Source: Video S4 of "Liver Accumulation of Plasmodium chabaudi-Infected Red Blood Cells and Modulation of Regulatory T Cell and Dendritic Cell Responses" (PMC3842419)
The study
The authors infect mice with the blood stage of the malaria parasite Plasmodium chabaudi chabaudi AS. They image the exposed liver of living, anaesthetised mice to follow infected red blood cells, regulatory T cells (Tregs) and dendritic cells, and also examine liver immune cells by flow cytometry and culture assays.

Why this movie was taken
It is the non-infected control for the Treg movies, which also cover days 7 and 21 of infection. The mouse is a Foxp3-GFP reporter (B10.PL background), so Tregs are green. Rhodamine B-Dextran, injected intravenously, shows the blood vessels in red. Left panel: the fluorescence recording. Right panel: the same field as a software representation, with Tregs as green dots and their tracks as red lines. Spinning disk confocal, 20X objective, z-volumes of 7 to 10 planes 2 µm apart. Each grid square is 20×20 µm; the axes run to about 360. The printed clock runs from 0.00 to 29.07 min over 52 frames, so about 34 s per frame if evenly spaced.

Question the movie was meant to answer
How are Tregs distributed in the liver of a non-infected mouse, and how, if at all, do they move over about 30 min?

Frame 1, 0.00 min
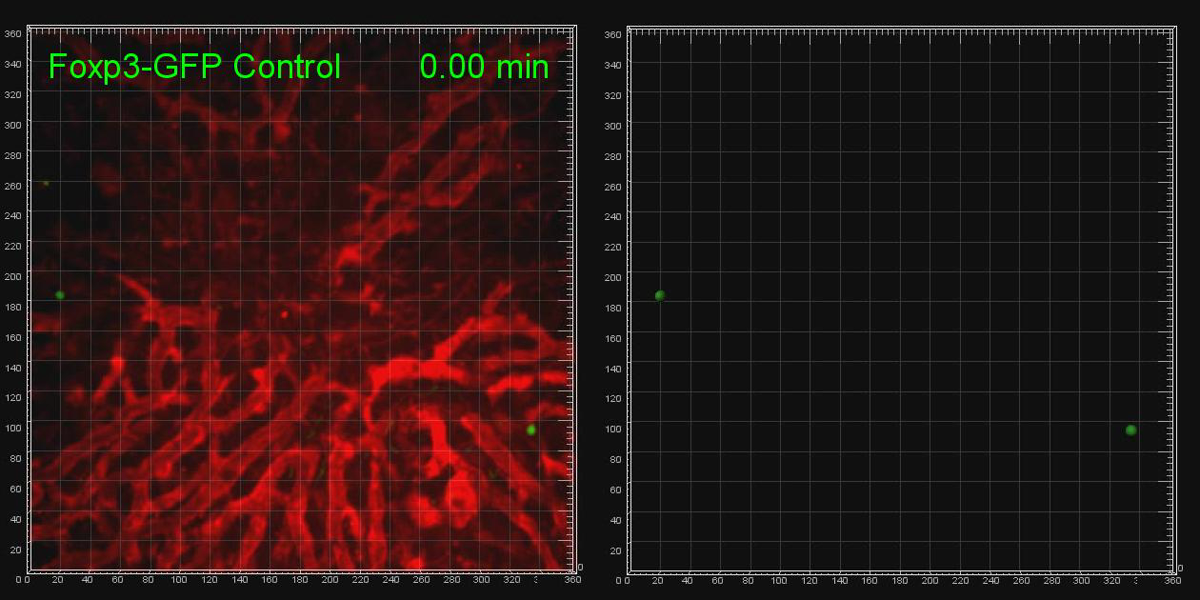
In the liver of a healthy mouse, blood filters through sinusoids, leaky capillaries that run between plates of hepatocytes and drain from portal vessels toward central veins. Rhodamine B-dextran in the plasma outlines this network: narrow, branching sinusoids run roughly parallel through the lower field, with unlabelled strips of hepatocytes between them, and wider, brighter channels nearby are probably collecting or feeding venules. The filled network shows that plasma tracer has reached these vessels, while the dimmer upper region may be less perfused or simply lie out of the thin imaged volume.

Regulatory T cells, reported by Foxp3-driven GFP, restrain other immune cells, largely through contact and inhibitory cytokines. In other liver imaging work, lymphocytes crawl along sinusoid walls or stop there. This uninfected animal sets the baseline for asking whether malaria changes Treg number and movement.

At this moment Tregs are scarce. Only two compact, rounded cells are marked, more than 300 µm apart and with no cluster around either; a third, much fainter spot is unmarked and could be a deeper cell or autofluorescence. Whether the two lie inside sinusoids or in the tissue beside them is unclear, and one frame cannot show whether they are crawling or arrested.

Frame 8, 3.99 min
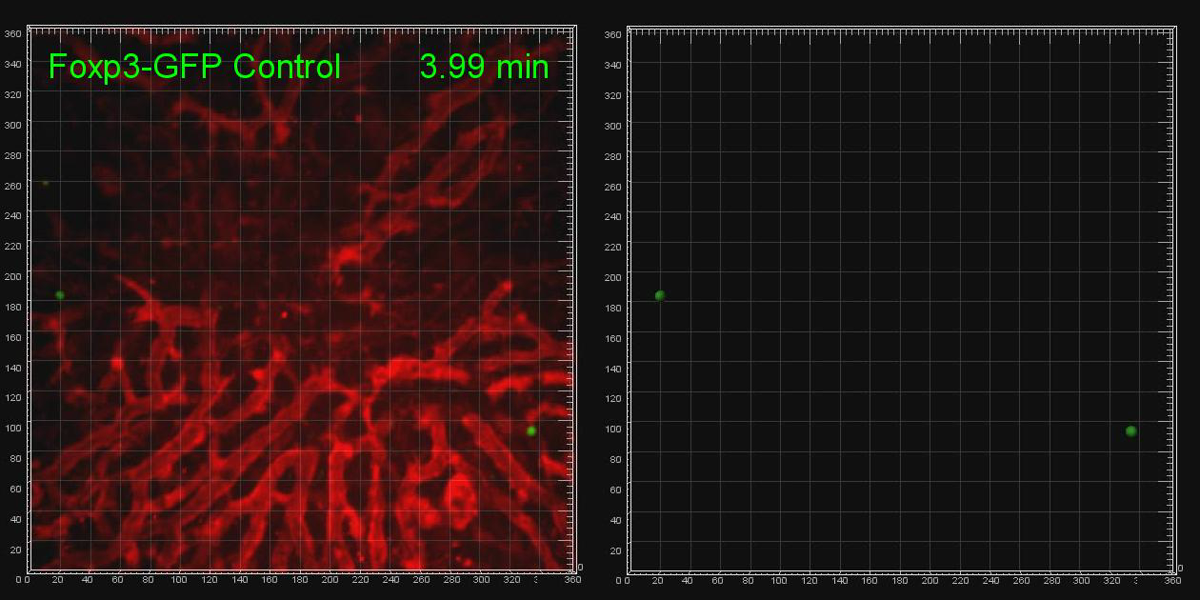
The two marked Tregs are arrested, not patrolling. Over 4 min each stays within about a cell diameter of its starting point and remains compact, with at most a slight, passing elongation in the one beside the well-filled sinusoids. NKT cells crawl in liver sinusoids at about 10 µm/min (PMC4438604), so steady crawling at that rate would have carried these cells about 40 µm, or two grid squares. They are probably held by adhesion to sinusoidal endothelium or to resident cells, though neither contact is resolved. The faint unmarked spot also stays put.

A third, bright, cell-sized GFP signal stops at the mouth of a sinusoid in the lower field. It is absent at 1.14 min, sits at the same place at 1.71 and 2.28 min, and is gone by 2.85 min. It is probably a Foxp3-positive cell that held for at least half a minute and then left, although the software never marks it, so its arrest was far shorter than that of the two marked cells. A much smaller speck at 3.42 min could be debris. The wide channel nearby looks dimmer at 3.99 min; a small focus shift could explain this, so it is not evidence of altered flow.

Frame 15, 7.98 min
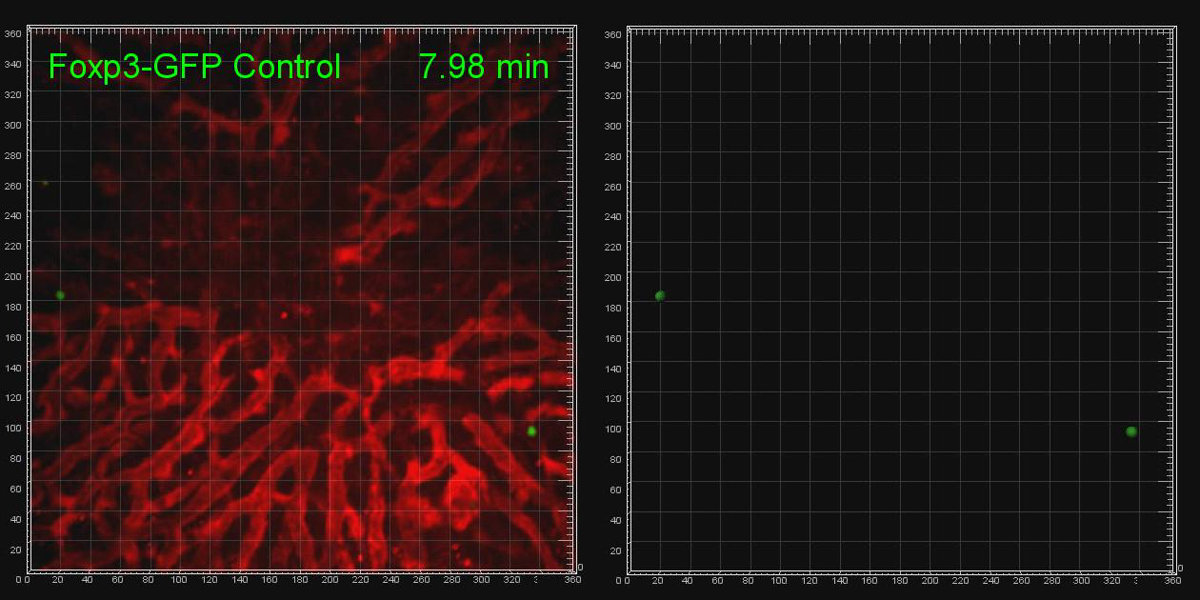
The two resident Tregs remain arrested, now for 8 min: each stays at its starting position and compact, with no sustained elongation or search of neighbouring sinusoids. A hold this long makes a brief pause in crawling less likely and favours stable adhesion, though what holds them is still unresolved. The faint unmarked spot also stays fixed.

Two more brief GFP signals appear, one near the Treg in the well-perfused region at 4.56 min and another among distant sinusoids at 6.84 min. Both are absent by the next frame and neither is tracked. They are probably Foxp3-positive cells carried past in blood, each caught in only part of the z-volume, but debris or autofluorescence remains possible.

On the side of the dimmer Treg, one oblique sinusoid fades while a neighbouring loop fills in over several frames. Slow focal drift explains this more simply than rerouted blood flow, since most of the network holds its pattern.

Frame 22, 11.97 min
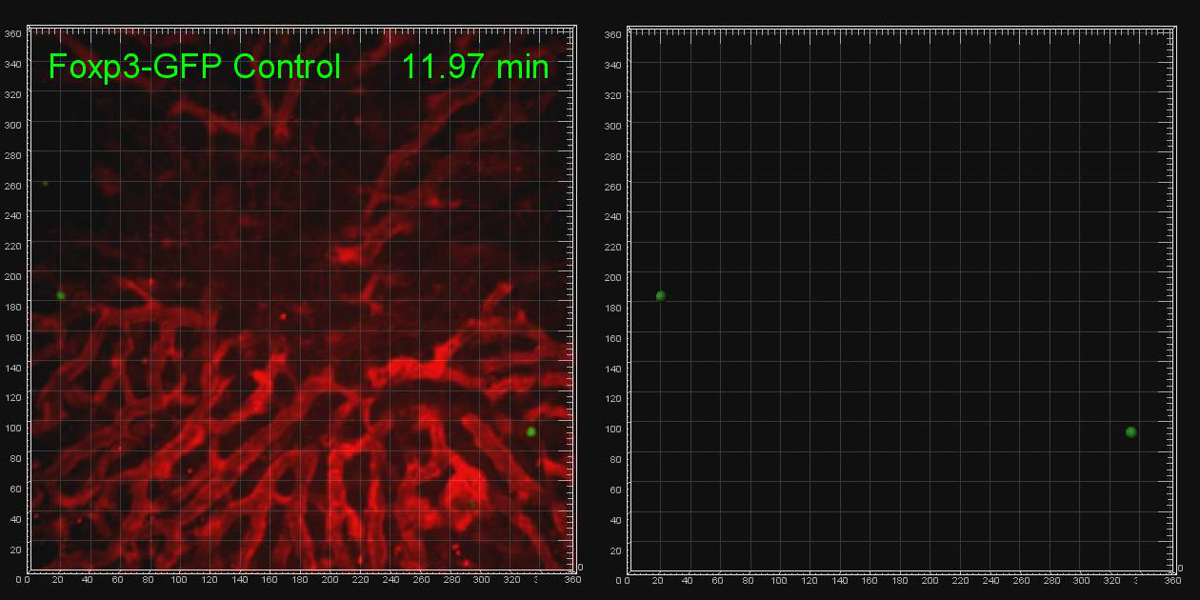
The two resident Tregs stay arrested through 12 min: each holds its position and compact shape, and no track of appreciable length forms behind either. The faint unmarked spot also stays put. Adhesion remains the likely explanation, with physical lodging as an alternative I had not raised. Mouse sinusoids measure about 9 µm across near portal vessels and 14 µm near central veins (PMC3702620), somewhat wider than a resting lymphocyte, so lodging would need an unusually narrow stretch. The movie does not resolve vessel walls or contacts well enough to separate the two.

No further brief GFP signal is evident, so the earlier candidate passing cells look infrequent. A very faint, untracked GFP signal has been inside the wide, bright channel since about 9 min and does not move; it could be a deep or weakly labelled cell, or autofluorescence.

Plasma tracer still outlines the sinusoids, with no obvious spread into the hepatocyte strips. The wide channel dims and brightens again, while part of the dim upper loop fades and a short segment near it appears. Small depth shifts probably explain this; filled lumens alone do not measure flow.

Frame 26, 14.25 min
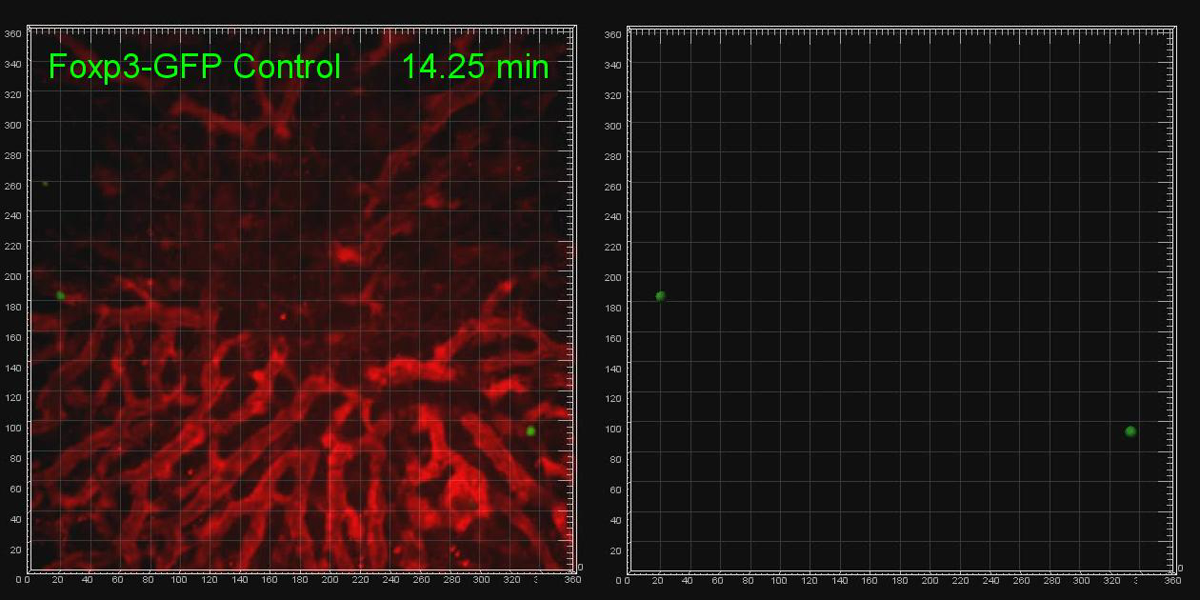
The two resident Tregs remain arrested at 14 min, about halfway through the recording. Each has a net displacement of less than roughly a cell diameter, so average net speed is well below 1 µm/min, and neither sends out a lasting protrusion that would suggest a failed attempt to crawl.

The Treg in the well-perfused region sits just off the visible end of a curved, filled sinusoid, in a tracer-poor gap. It could be in the tissue beside it, or in the continuation of that sinusoid, out of focus or with its plasma displaced by the cell itself. If it lies outside the lumen, lodging in a narrow vessel would not explain its arrest, but the movie cannot settle this.

The very faint, untracked GFP signal stays inside the wide, bright channel through 13.68 min and is fainter at 14.25 min. It may be a weakly labelled or deeper cell held at the wall, or autofluorescence.

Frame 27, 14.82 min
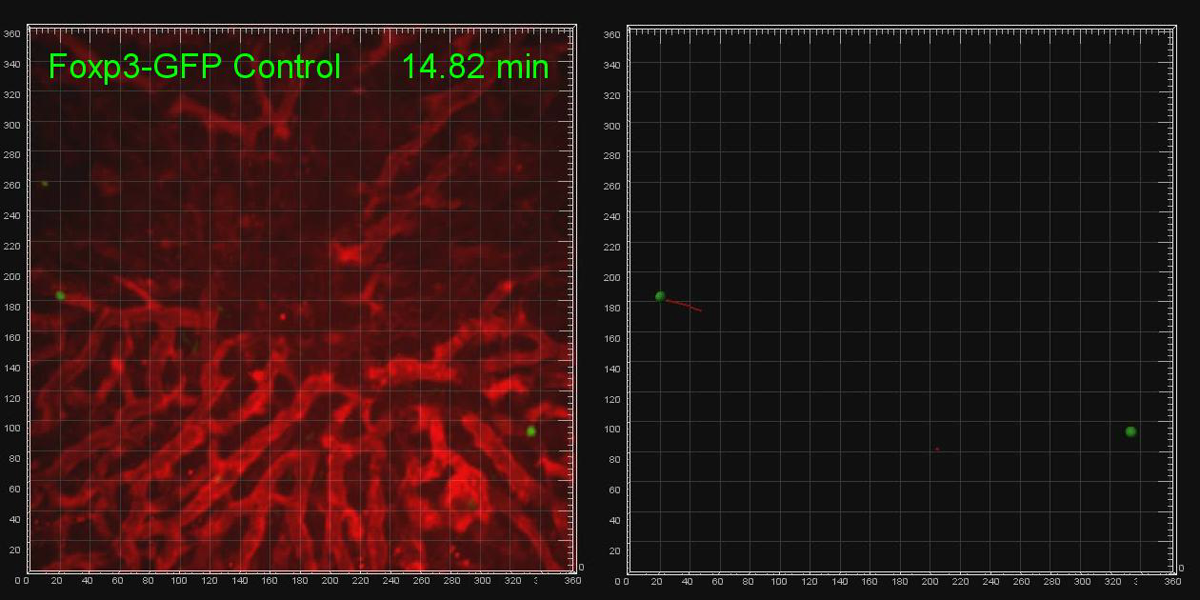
Both resident Tregs stay arrested: neither changes position, and both remain compact. A line about 25 µm long now runs from the dimmer Treg in the tracking panel, and a tiny mark lies elsewhere with no cell on it, yet no cell has moved. The software draws a cell's whole path from the start in the infected-mouse Treg movies of this study, so these lines are probably paths still to come rather than movement at this moment.

The same frame brings a sudden lift of the dim background across the whole field, while the brightest lumens do not change. More plasma tracer or leakage would not do this; probably two consecutive recordings are joined here. The vessels and both Tregs match across the join, so the same cells are still arrested, but any time lost between the recordings is not shown by the clock.

The line follows a dextran-filled segment between the dimmer Treg and the neighbouring network. That segment began to show at 14.25 min and is clearer now, probably through a small depth shift, so this Treg probably sits in or against a sinusoid whose wall is still unresolved.

Very faint GFP smudges are visible in a tracer-poor gap among nearby sinusoids; they could be deeper, weakly labelled cells or hepatocyte autofluorescence.

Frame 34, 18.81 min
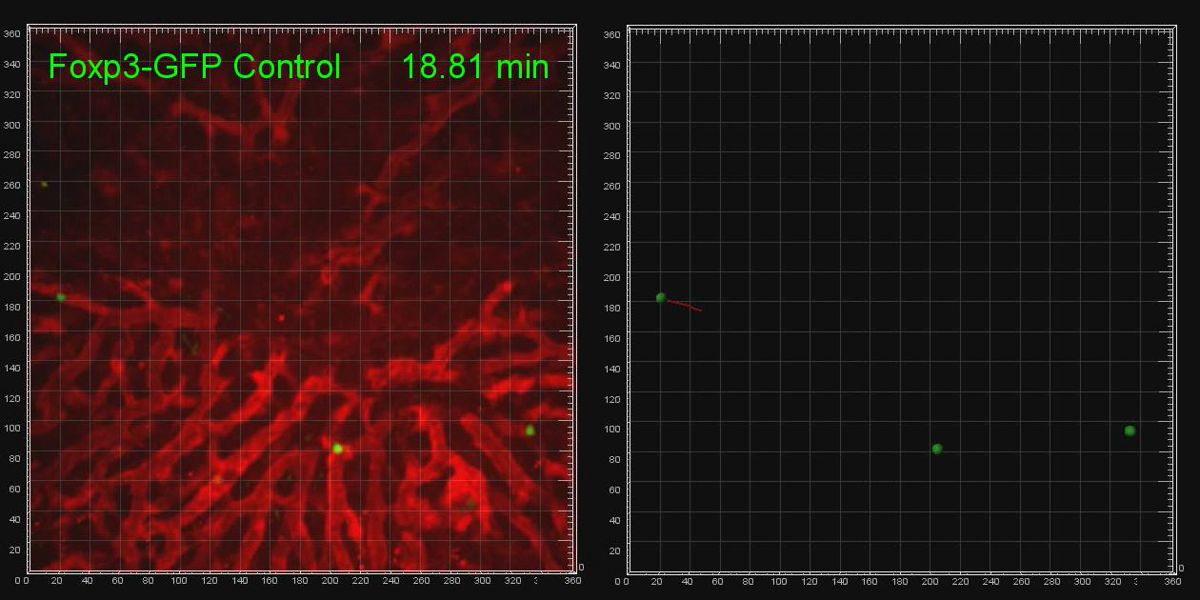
A Foxp3-positive cell has newly arrived among the well-perfused sinusoids, while both resident Tregs remain arrested, now for nearly 19 min by the printed clock. The bright, rounded newcomer is absent at 17.67 min, appears at 18.24 min, and by 18.81 min a matching cell sits about 23 µm away, where a short cross-branch meets a long sinusoid. If this is one cell, it averaged about 40 µm/min, too fast for typical crawling. Red cells in rat sinusoids travel at about 0.4 mm/s (PMC1550823), hundreds of times faster, so the cell was not simply drifting freely throughout. It probably rolled, or paused, was carried a short way and was stopped again at the junction by adhesion or a narrow lumen; two separate passing cells remain possible.

The newcomer first shows about 14 µm from the place where an untracked cell held briefly at 1.71–2.28 min. This group of connecting sinusoids therefore catches cells more than once, though two cases could be chance.

The tiny mark in the tracking panel lies where this Treg is now marked, which fits a path drawn in advance.

The faint smudges stay fixed among the sinusoids, as expected for autofluorescence or stationary, weakly labelled cells.

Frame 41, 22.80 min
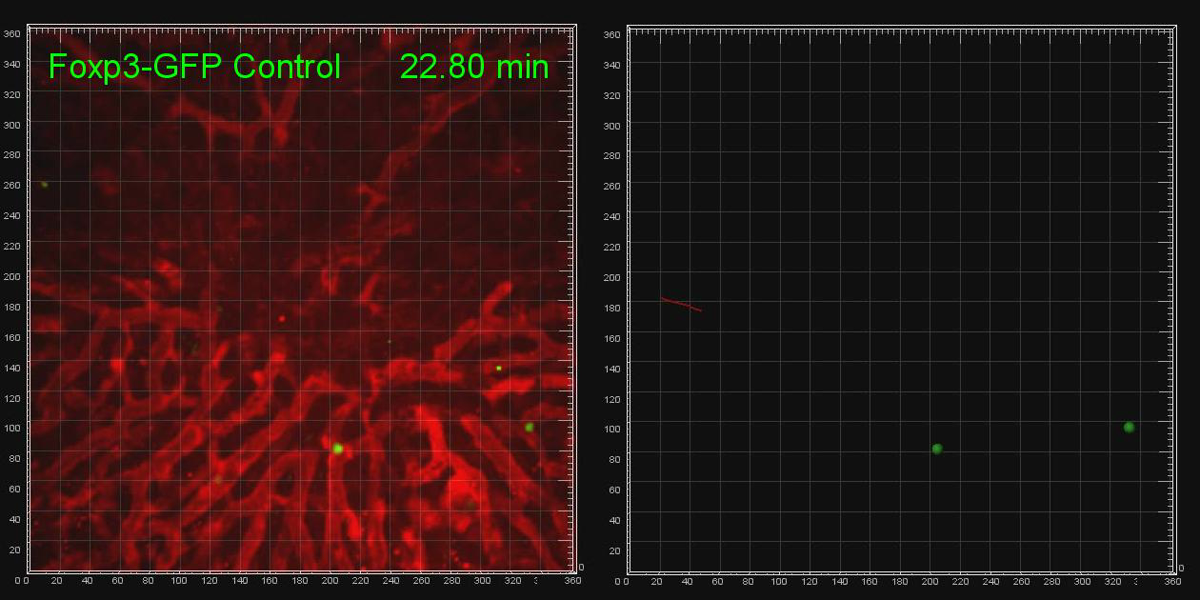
The dimmer resident Treg has let go after more than 19 min of arrest. It is still in place at 19.38 min, lies about 20 µm along the dextran-filled sinusoid at 19.95 min, then creeps about 6 µm more by 21.66 min to where this sinusoid joins the neighbouring network, and is missing from 22.23 min onward. That step averages at least 34 µm/min, fast for crawling but far slower than free sinusoidal flow. Tissue around it shifts by less than 1 µm, so the movement is the cell's own displacement. The cell probably lost adhesion, slid or was pushed along the lumen, and was briefly caught again. It may then have been swept off or left the imaged depth, since nearby sinusoids also change in sharpness. It follows the line drawn for it since 14.82 min.

The newcomer holds at its sinusoid junction for 4 min, so fast arrival can end in firm arrest. The Treg in the well-perfused region shifts by only 2–3 µm. A short stub of dextran now shows on the side of it away from the curved sinusoid, so it too probably lies in or against a sinusoid. A small bright GFP signal appears nearby at 22.80 min, too new to interpret.

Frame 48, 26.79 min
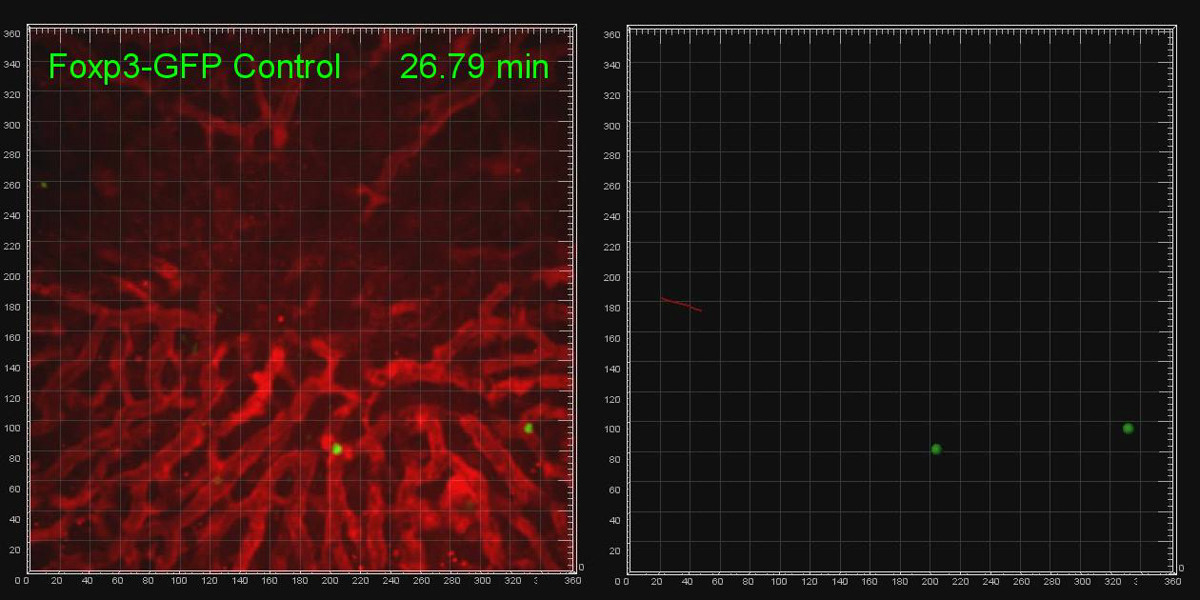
The liver now holds two arrested Tregs, and neither moves appreciably in these 4 min. The newcomer has stayed at its sinusoid junction for about 8 min, so its stop was no momentary snag. The Treg in the well-perfused region has held its place for nearly 27 min. Both remain compact, with no lasting protrusion. The newcomer fits capture from blood by endothelial adhesion or a narrow lumen. The sinusoid beyond it stays filled with dextran, so plasma tracer is not excluded there, although filling does not prove flow.

The dimmer Treg that let go has not reappeared. Only its track persists, so its long arrest was reversible, but where it went is unknown.

The small GFP signal seen at 22.80 min is gone by 23.37 min, probably a passing cell or debris. The faint, untracked signal in the wide channel is still there, as it has been since about 9 min with only small changes in brightness. Staying fixed so long inside a filled channel, it is more likely autofluorescence or a weakly labelled cell held at the wall than anything passing.

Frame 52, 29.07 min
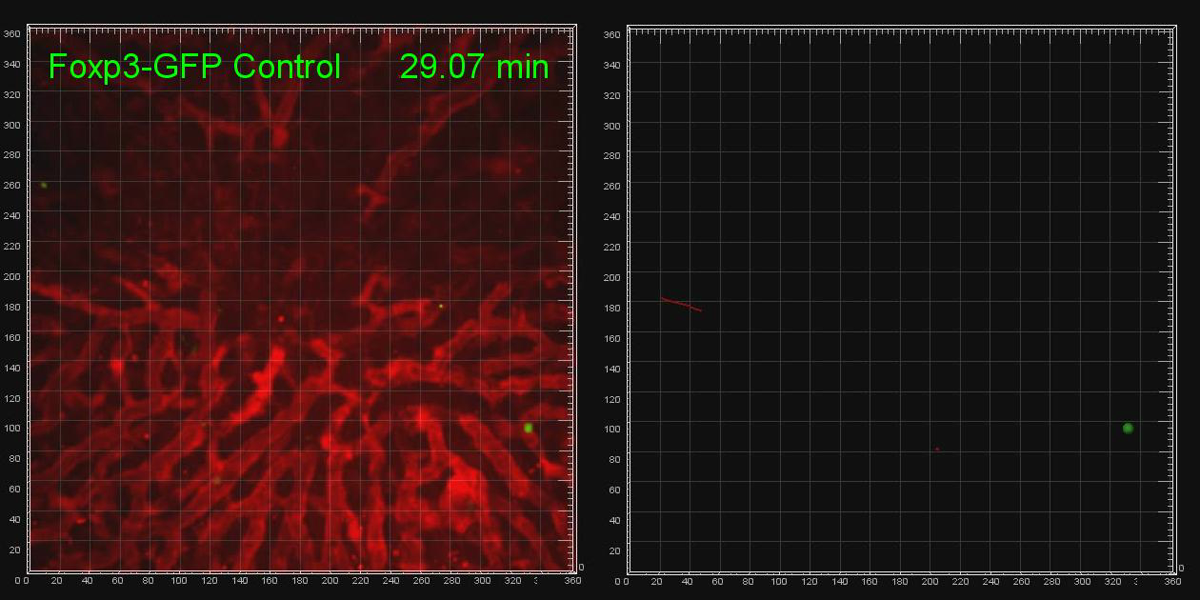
The newcomer Treg lets go after about 9 min at its sinusoid junction. At 27.36 min its signal is dimmer there, while a second, elongated GFP streak lies about 20 µm along the same sinusoid, and by 27.93 min both are gone. Probably one cell left while the z-volume was being collected, so different planes caught it before and during its move, although a second passing cell is possible. Dextran then fills the spot it occupied, supporting a position inside the lumen, where it had displaced plasma. Weakened adhesion or a push from flow could explain the abrupt release, with no crawling beforehand.

The Treg in the well-perfused region remains arrested after 29 min. A GFP signal in a distant sinusoid is visible only at 27.36 min, probably another passing cell; a tiny speck at the end is too new to interpret.

In this uninfected field, then, Tregs are sparse and mostly stationary, but two of the three tracked cells leave suddenly, so arrest is often reversible.

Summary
In the liver, blood filters through sinusoids narrow enough to bring passing lymphocytes against the endothelium, where Tregs can stop. In this uninfected field, Rhodamine B-dextran outlines the sinusoids throughout, and Foxp3-GFP marks few cells. Two resident Tregs, over 300 µm apart, stay compact and arrested from 0.00 min. An untracked, cell-sized signal holds at a sinusoid mouth at 1.71 and 2.28 min and then leaves. A third tracked Foxp3-positive cell appears at 18.24 min and by 18.81 min has probably moved about 23 µm to a sinusoid junction, where it stops. The dimmer resident releases between 19.38 and 19.95 min, shifts about 20 µm along a dextran-filled sinusoid, and is missing from 22.23 min. The newcomer releases around 27.36 min, after about 9 min, and dextran fills its place. The other resident stays arrested to 29.07 min. Adhesion, a narrow lumen, or both probably hold these cells, but contacts are unresolved. Slow changes in which sinusoids look sharp fit focal drift better than altered flow. The background steps up once at 14.82 min, where two recordings are probably joined; the same cells and vessels continue across it.

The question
The movie answers this partly. In this field Tregs are sparse and scattered, with two or three tracked at once and no clusters (0.00, 7.98 and 22.80 min). Their usual state is arrest: both residents hold from 0.00 to 19.38 min, and one to 29.07 min. Movement comes as abrupt steps of about 20 µm (18.24–18.81, 19.38–19.95 and 27.36 min), with no sustained crawling visible. The steps average 30–40 µm/min, faster than the roughly 10 µm/min of crawling liver NKT cells (PMC4438604) and far slower than sinusoidal blood flow. The main uncertainty is whether they are active, since 34 s sampling cannot separate fast crawling from sliding or being carried. One field and three tracked cells cannot establish distribution across the liver, and any effect of infection needs the day 7 and 21 movies.

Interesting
First, two tracked Tregs leave abruptly after long arrest, without visible crawling beforehand. Arrest may be reversible adhesion under flow. I am fairly confident of the departures, but not of the cause; loss of focus could explain the final disappearances. Faster, deeper imaging with labelled endothelium, before and after blocking integrins such as LFA-1, would test this.

Second, GFP signals appear for single frames (4.56, 6.84, 22.80 and 27.36 min). Some may be circulating Tregs, so counting arrested cells would miss traffic through the field. Confidence is low, because several are smaller than the tracked Tregs, and debris and autofluorescence remain possible. An injected, differently coloured Treg population and video-rate imaging would help.

Third, cells that stop do so near branches: the newcomer at a junction (18.81 min), the released resident where its sinusoid joins the network (19.95–21.66 min), and the brief untracked cell at a sinusoid mouth (1.71–2.28 min). Branch points may slow or catch Tregs. This is a guess from three cells in a densely branched network. Comparing stopping places with random points along the labelled sinusoids in many fields would test it, and brief intravenous anti-CD4 labelling would show whether the arrested cells are all intravascular.

